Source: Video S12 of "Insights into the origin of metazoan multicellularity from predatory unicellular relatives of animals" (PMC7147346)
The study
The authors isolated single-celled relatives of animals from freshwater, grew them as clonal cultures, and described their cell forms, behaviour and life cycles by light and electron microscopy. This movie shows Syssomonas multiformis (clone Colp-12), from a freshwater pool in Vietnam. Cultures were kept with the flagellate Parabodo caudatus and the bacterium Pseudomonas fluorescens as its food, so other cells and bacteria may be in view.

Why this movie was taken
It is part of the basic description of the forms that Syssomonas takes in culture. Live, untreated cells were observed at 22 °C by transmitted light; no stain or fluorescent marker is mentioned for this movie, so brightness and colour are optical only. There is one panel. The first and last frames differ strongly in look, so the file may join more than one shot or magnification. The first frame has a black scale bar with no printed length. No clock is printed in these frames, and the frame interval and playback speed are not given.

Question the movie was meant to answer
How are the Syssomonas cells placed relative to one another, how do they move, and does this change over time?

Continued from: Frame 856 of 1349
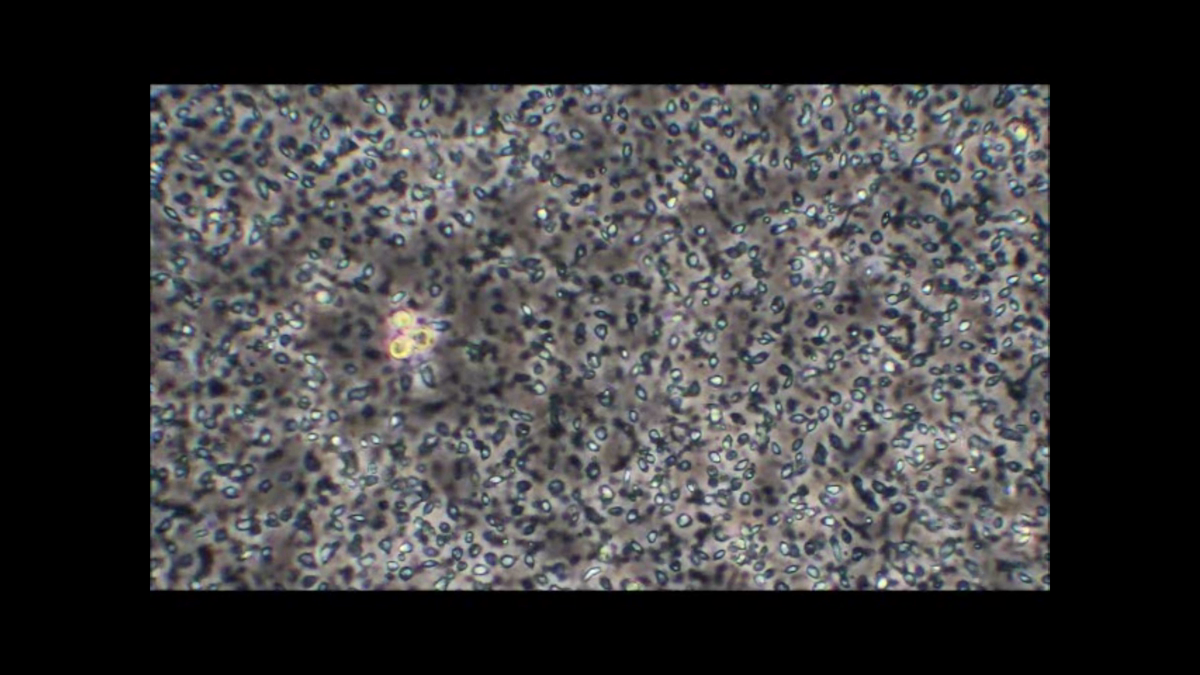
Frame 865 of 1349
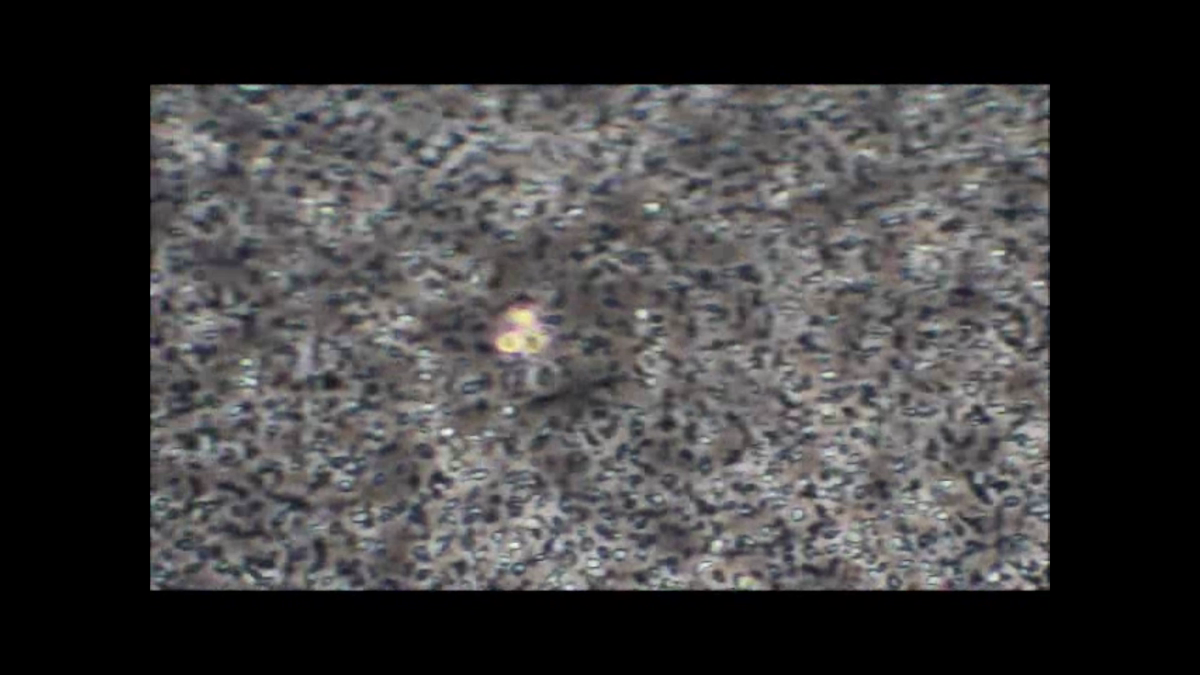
The three-cell cluster turns almost on the spot, so its flagella are probably producing torque with little net push, as in the earlier stall. Most of its apparent run across the field is stage movement. The same prey cells and the dark patch beside the cluster move with it, and relative to them it shifts by well under one cell diameter.

The open triangle rotates in plane by roughly 20°, mostly as the stage slows again. The cell with the dark inclusion swings level with its lower partner, while the third stays above them. All sides of the triangle turn by about the same amount, which supports rigid adhesion rather than cells sliding past one another. Turning relative to the prey cannot come from a sideways stage shift, and the prey layer keeps its arrangement, which makes a current unlikely.

The smeared outlines during the fastest movement are motion blur, not fusion. The three cells are distinct again afterward, and none joins or leaves. No flagellum or prey capture is resolved.

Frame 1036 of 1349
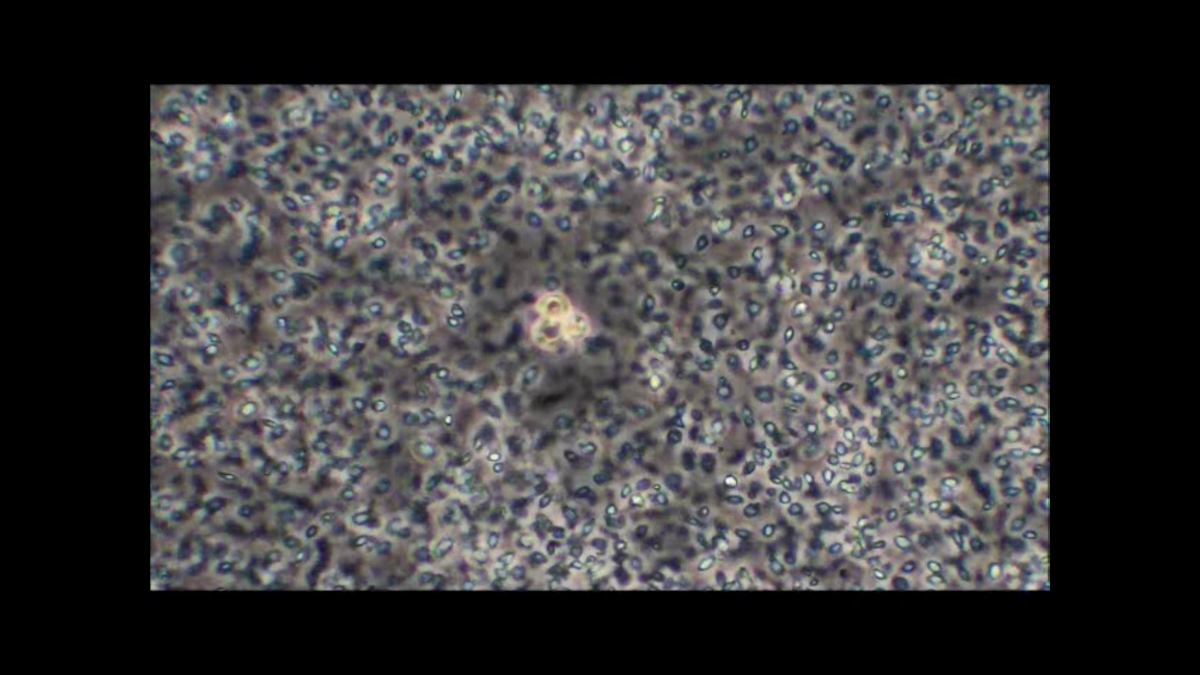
The three-cell cluster is still spinning slowly as a rigid body while a free cell, probably a solitary Syssomonas, races past, so attachment here goes with turning rather than travel. The free cell crosses on a nearly straight path, covering roughly ten cluster widths before leaving view, whereas the cluster shifts by less than one width over the whole interval. The prey layer stays put, so neither the stage nor a current explains this. Probably one flagellum drives the single swimmer steadily, while the attached cells' flagella push in conflicting directions. The passer's centre comes to about one cluster width from the group's centre, which leaves a gap of roughly one cell diameter to the nearest member in projection, yet it neither slows nor joins; its depth is unknown.

The cluster first barely turns, then rotates about a quarter turn in plane, with most of its small drift coming in that later phase. All three cells keep their relative order, which again supports firm adhesion. As focus changes, their outlines broaden and dark centres appear in all three; some of that darkness may be optical, so it is weak evidence for food vacuoles.

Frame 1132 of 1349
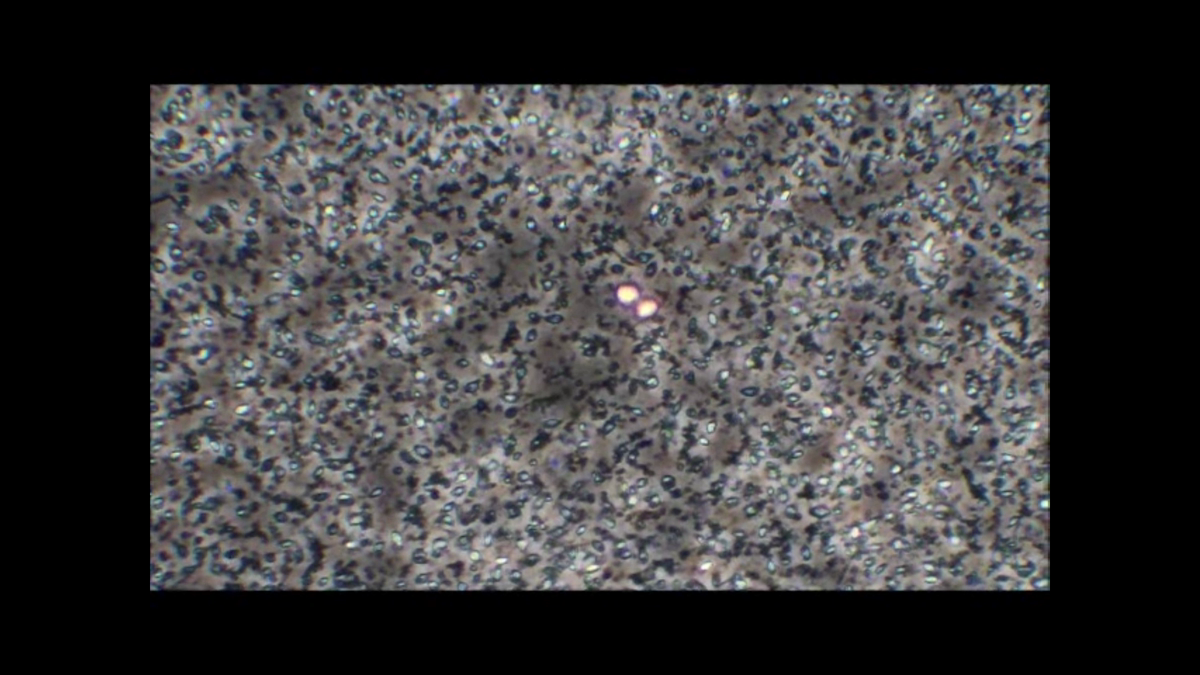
The three-cell cluster picks up net travel again, now combined with an out-of-plane roll. After barely advancing at first, it moves steadily to finish about one and a half of its widths away, fastest midway and slowing at the end. The prey layer and dark patch stay put, so the cluster is swimming. This qualifies my last note: attachment does not prevent travel, and the balance of forces from the unresolved flagella probably shifts as the group turns.

The open triangle tips edge-on. The cell on its outer side moves between its two partners, the three briefly form a short row, and then only two remain visible. The pair's axis meanwhile swings through very roughly 80°, mostly from mid-interval onward. The third cell is probably hidden, as in earlier rolls, since none is seen leaving, though its attachment is unconfirmed until it reappears. As focus settles on the prey, each cluster cell shrinks to a bright spot by lensing, so the final dark gap is not evidence of separation.

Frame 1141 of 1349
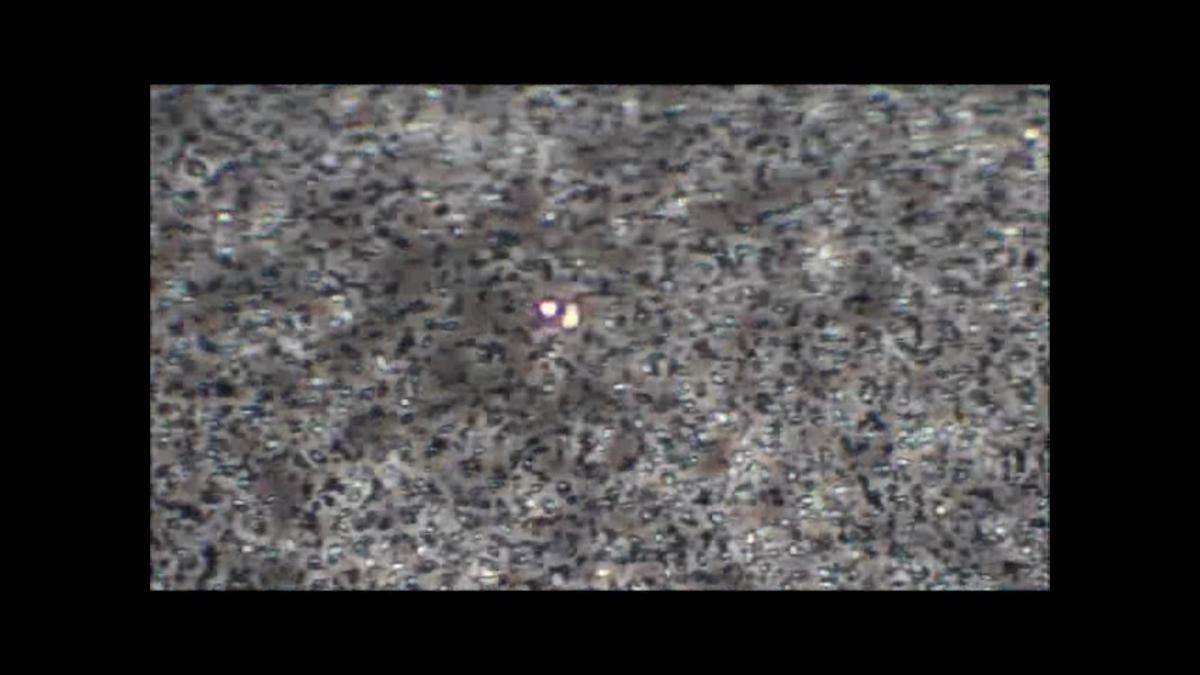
The cluster keeps rolling, and its hidden third cell is probably coming back into view. The lower of the two visible cells first stays single, then broadens, and ends as an upright, two-lobed body, with the smaller lobe on top. The stage movement smears everything sideways, so it cannot create this upright elongation. Division is a poor explanation for so quick a change in a group whose third member has disappeared and returned during earlier rolls. Attachment of all three therefore looks likely, although three separate outlines are not yet resolved.

Most of the cluster's apparent run is stage movement, shared by the prey layer and its dark patches. Relative to these, the cluster barely moves at first, then shifts by roughly one cell diameter as the second lobe emerges. A small net push thus accompanies the turn, probably from unequally opposed flagella, none of them visible. No cell is seen joining or leaving.

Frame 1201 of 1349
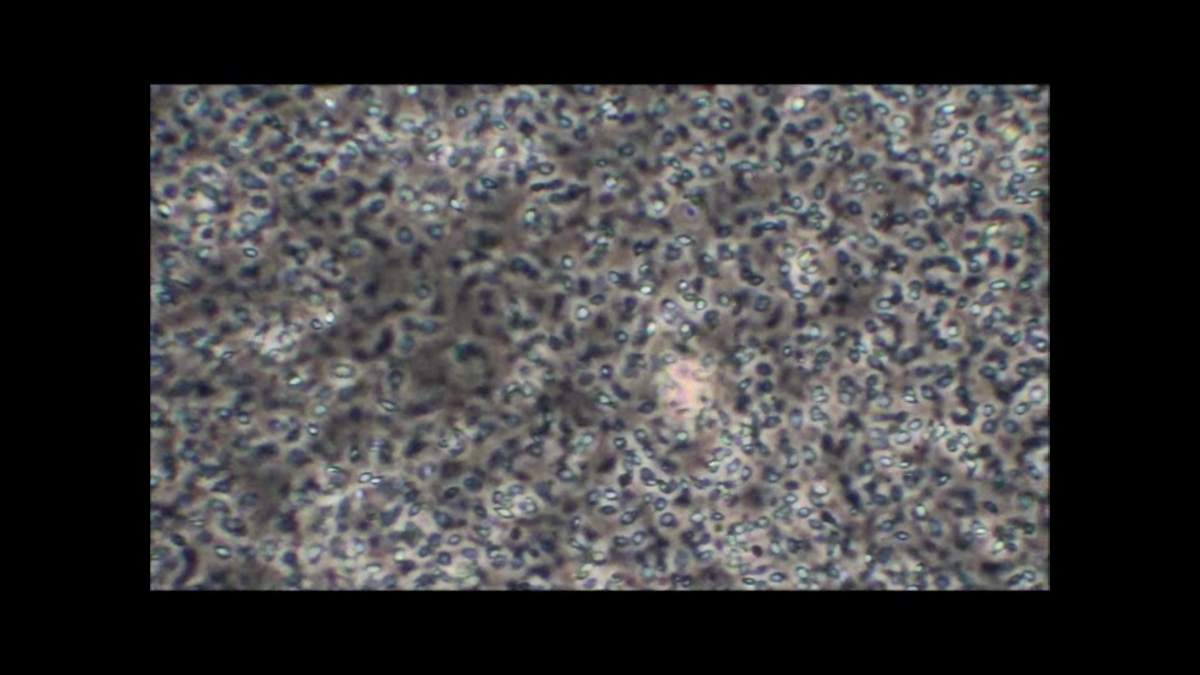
The hidden third cell is back in full view, so attachment held through the roll that concealed it, and the three-cell cluster is now swimming as one body. The two-lobed cell body opens into two separate rounded cells beside the first, restoring the triangle and making division unnecessary as an explanation.

With the prey layer almost stationary throughout, the cluster covers about three of its own widths, fastest early on, then slower along a curving path that bends back slightly at the end. The triangle turns only a little in plane, by roughly 15°, after opening. With less tumbling, the flagella probably combine into a steadier push before that direction shifts, though none is resolved.

Focus reaches the cluster while the prey blur, then returns to the prey and turns the cluster into a pale haze. The cells are thus at another depth, not dissolving or merging. Two dark centres briefly show inside the haze, but the final arrangement cannot be read, and no prey capture is seen.

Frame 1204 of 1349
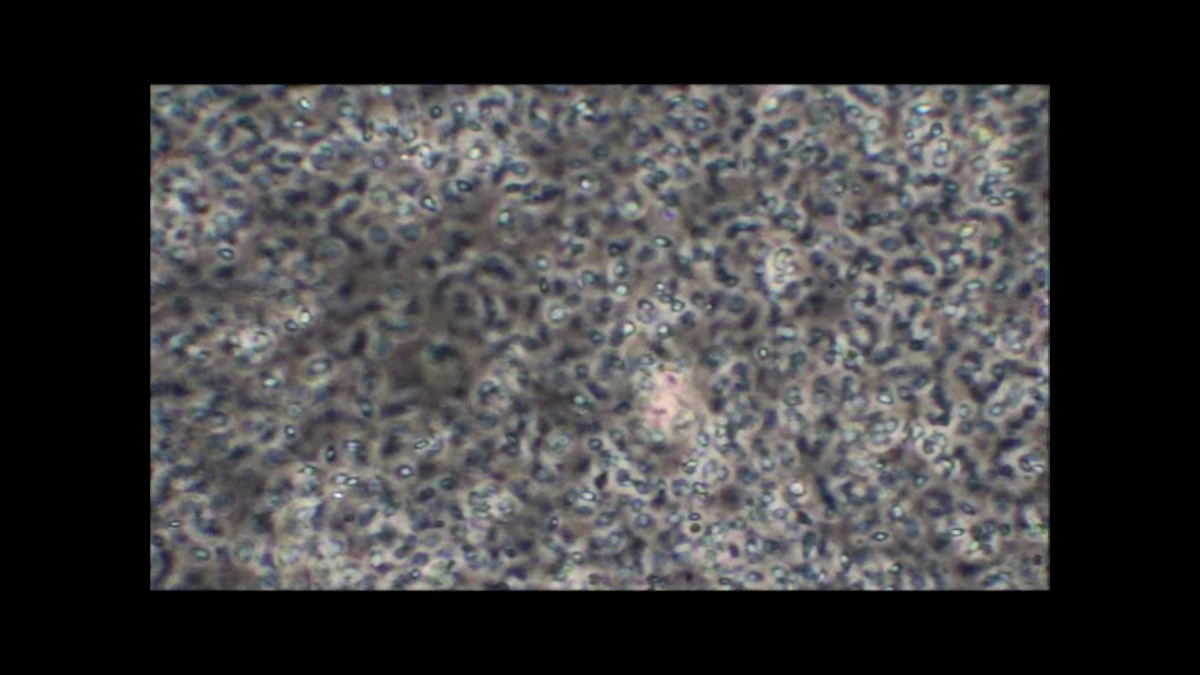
The three-cell cluster barely moves over this very short interval. Most of its apparent shift is shared by the prey layer and is therefore stage movement. Relative to neighbouring prey, the cluster creeps by well under one of its own cell diameters, too little to show whether the unresolved flagella have changed their push or merely continue the slower, bending swim seen before.

The cluster stays a compact pale haze, so its members are probably still attached at a different depth from the prey. The prey also blur as focus shifts, and a dark spot near the top of the haze becomes clearer. That spot could be the optical centre or an inclusion of one cluster cell, but a prey cell overlapping it in projection is also possible. The three outlines cannot be read here, so neither the arrangement nor the attachment can be confirmed until the cells come back into focus. No cell is seen leaving or joining.

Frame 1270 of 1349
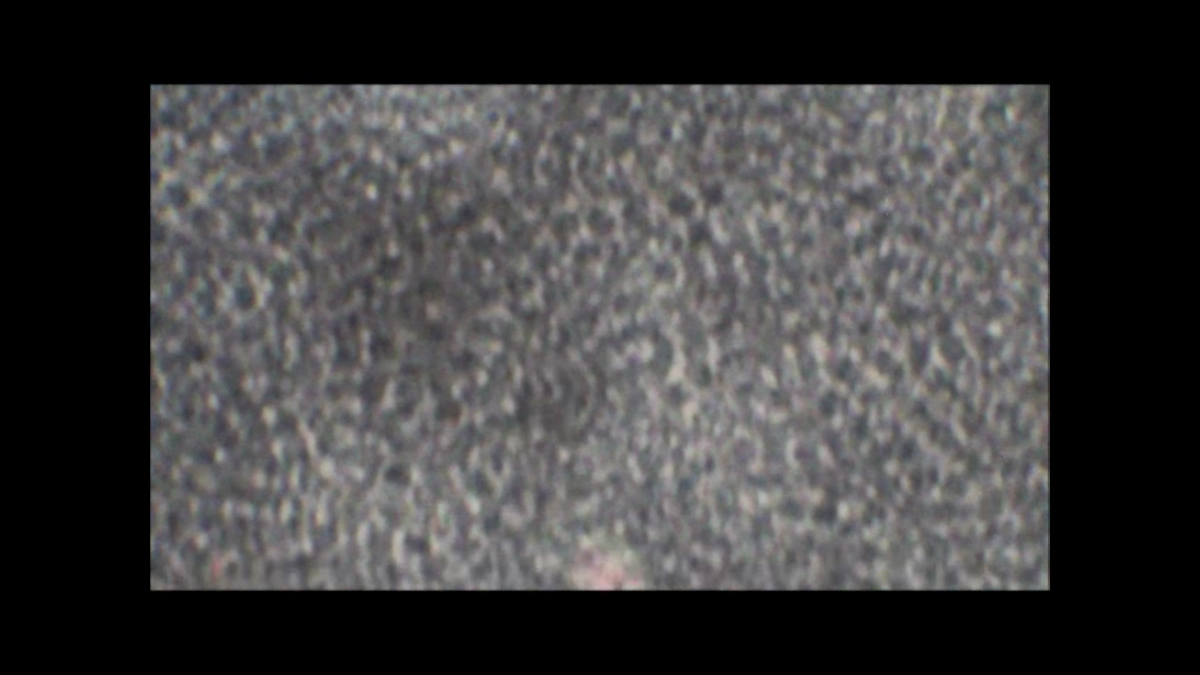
The three-cell cluster is still attached and makes one of its steadiest swims in this culture, covering about four of its own widths at near-constant speed until it slips out of view. The prey layer stays put through most of this, so the group propels itself. Its path is almost straight, bending slightly late on.

The pale haze resolves into three cells, settling the attachment question left open last time. The triangle keeps its shape as it turns in plane by roughly 50°, mostly early, with little out-of-plane roll. When rolling is limited, the unseen flagella probably keep their directions long enough to add up to a steady push. The cells then shrink to bright spots with dark gaps, but this is lensing, and their spacing stays about the same.

Only two cells are visible as the group leaves because the field edge cuts it off, not because one is shed. A late stage shift probably brings the same cluster partly back as a defocused haze, so its final arrangement cannot be read.

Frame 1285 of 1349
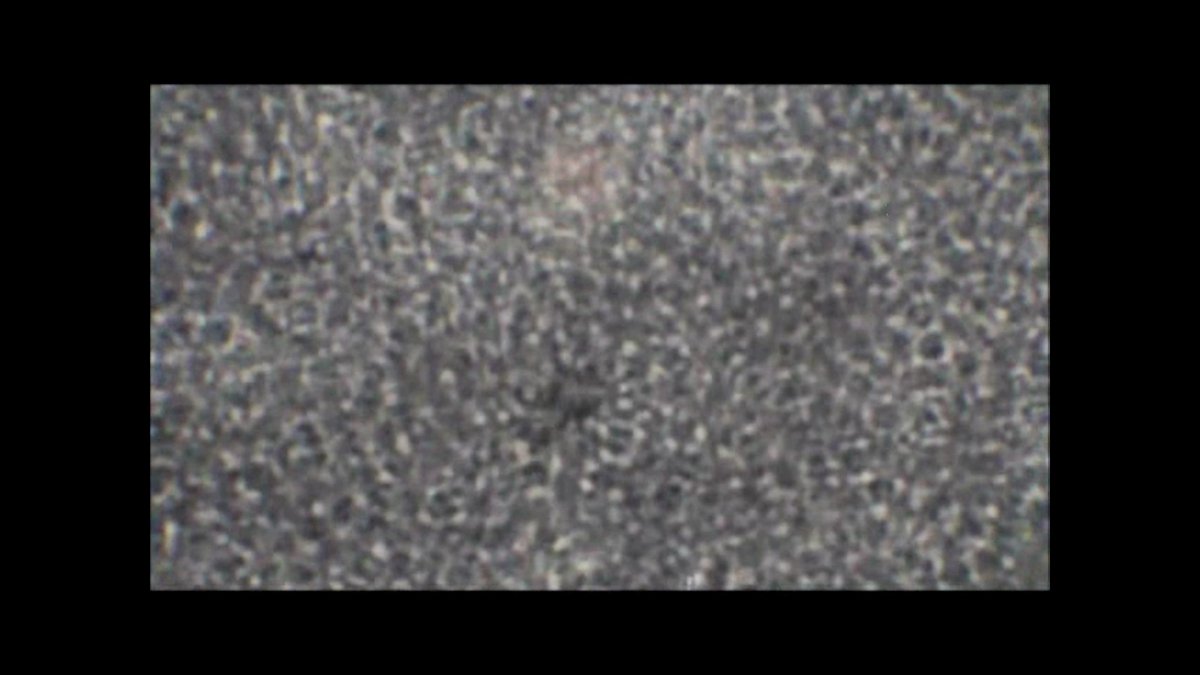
The cluster makes little swimming progress that can be shown here. The pale haze, probably the same three-cell group, comes fully back into view and crosses much of the field, but the prey layer streaks in the same direction. At first the haze keeps almost the same spacing from recognisable marks in that layer, so stage movement explains its travel. Later it may gain a little on the prey, which would fit continued swimming, but motion blur makes that uncertain. A small dark smudge near mid-field does not follow the prey, so it probably lies in the optics and cannot serve as a reference.

The haze stays compact, which suits cells still attached, and its return supports the earlier view that the group left view intact. It pales as the prey sharpen at the end, placing the group at another depth. Its members, their turning and their flagella cannot be resolved, and no cell is seen leaving or joining.

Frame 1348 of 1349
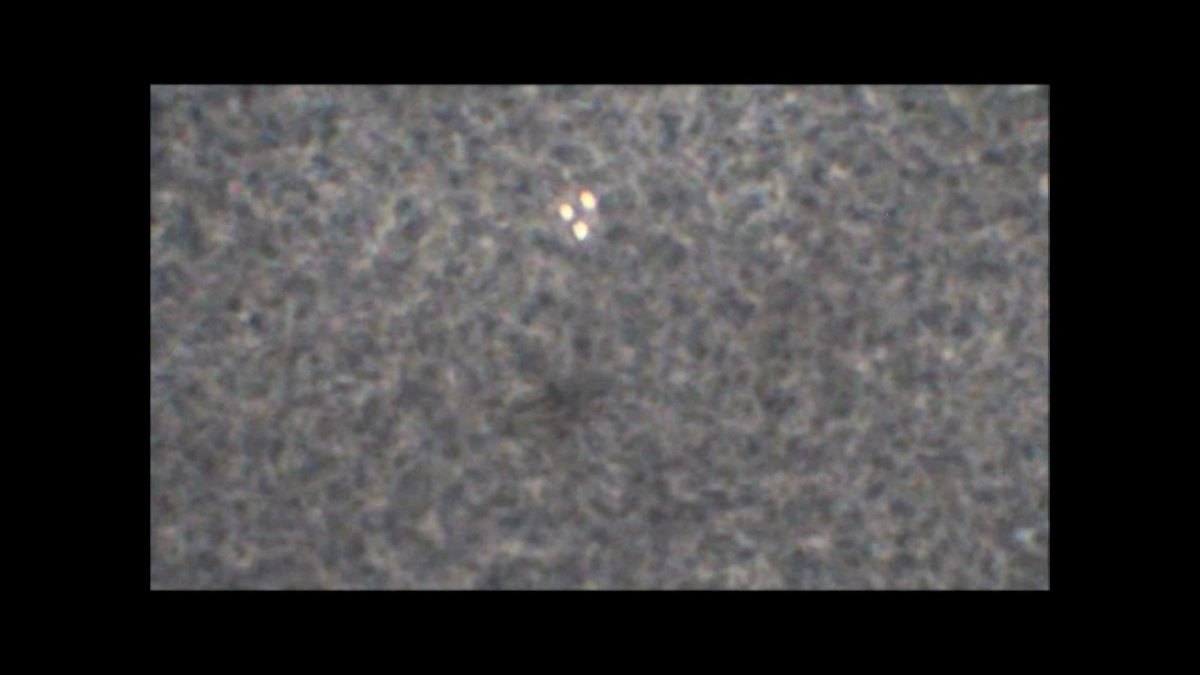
The three-cell cluster ends the film intact, rolling and turning as one body. The pale haze resolves into two cells side by side, blurs again, then reappears as a shallow triangle that opens to show three rounded cells. The two-cell view is therefore best explained by a hidden member, and the group's attachment, unreadable last time, is confirmed. Late on, the open triangle turns in plane by roughly 30°, keeping its order and about the same spacing, as firm adhesion predicts. The final dark gaps are lensing, not separation.

At first the haze edges away over a stationary prey layer, so some swimming is likely. Its later back-and-forth shifts cannot be divided between swimming and stage movement, because the prey are too blurred to track.

Across this field, the same small group probably persists while wandering, pausing and turning, driven presumably by flagella never resolved. No recruitment, loss, division or prey capture is seen, so how the cluster formed remains open.

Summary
Syssomonas cells here live both singly and in small attached groups that swim as one body. Flagella are not resolved on the groups; they probably supply the drive, and the way their pushes add or cancel would set the group's path. Times are frame numbers, as no interval is given.

In the first shot (frames 1 to about 310), a rosette-like group of at least five cells, each about 13–15 µm, swims, tumbles and doubles back among stationary cells and debris, while at least three free cells swim through about ten times faster (88–163). The film then cuts to a different culture field, crowded with probable Parabodo prey. There a three-cell cluster rolls and wanders (313–577), swims a little farther, then slows almost to a standstill (by 748), travels again (by 856), then mostly spins (to 1036). It later makes steadier runs, including a nearly straight one of about four cluster widths (1204–1270), and ends as an open triangle (1348).

Members disappear when rolling hides them, then return (436–562, 1132–1201). No joining, loss, fusion, division or prey capture is seen.

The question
The movie answers partly. Placement is clear: many cells are solitary, while others touch in compact groups with separate outlines, rosette-like in frame 235 and triangular in frames 856 and 1348. Movement is also clear where prey or debris give a stationary reference: groups swim, roll and turn as units (1–307, 1036–1132, 1204–1270), and single cells swim independently (88–163, 523–640, 874–955).

Over time, orientation, speed and course change, but membership apparently does not. Frame 436 shows two main cells only because the third is hidden. Some later movement (1270–1348) cannot be separated from stage movement. How clusters form, how long they last and how their flagella are arranged remain unanswered.

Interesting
1. Cells keep their order and spacing while the triangle turns (748–1036, 1204–1270), so contacts may be firm, perhaps through adhesion proteins, shared matrix or an incomplete-division bridge. Rigidity: fairly sure; mechanism: unknown. Test with electron microscopy of clusters, calcium removal or mild protease.

2. The cluster alternates between stalls with turning and directed runs, the straightest with little rolling (1204–1270). Single cells pass both clusters far faster: two near the first cluster move about 7–8 µm per frame against about 0.7 µm for the group (88–130), and one crosses beside the second (874–955). Unaligned flagella may make grouping costly for travel. The pattern is moderately sure, though it rests on two clusters and three tracked swimmers; the cause is a guess. Test with high-speed imaging of flagella and tracking of clusters of different sizes.

3. Free cells come near the clusters, pause against a resting cell (133–148) and pass close to each other (529–577) without sticking. In another movie of the study (Video S11, temporary aggregations), cells beside a looser group do come and go, so here adhesion may need a particular cell state, longer contact or shared descent. Confidence is low, because depth is uncertain and encounters are few. Test by mixing two differently labelled populations: mixed clusters would show aggregation, single-label clusters would favour division.

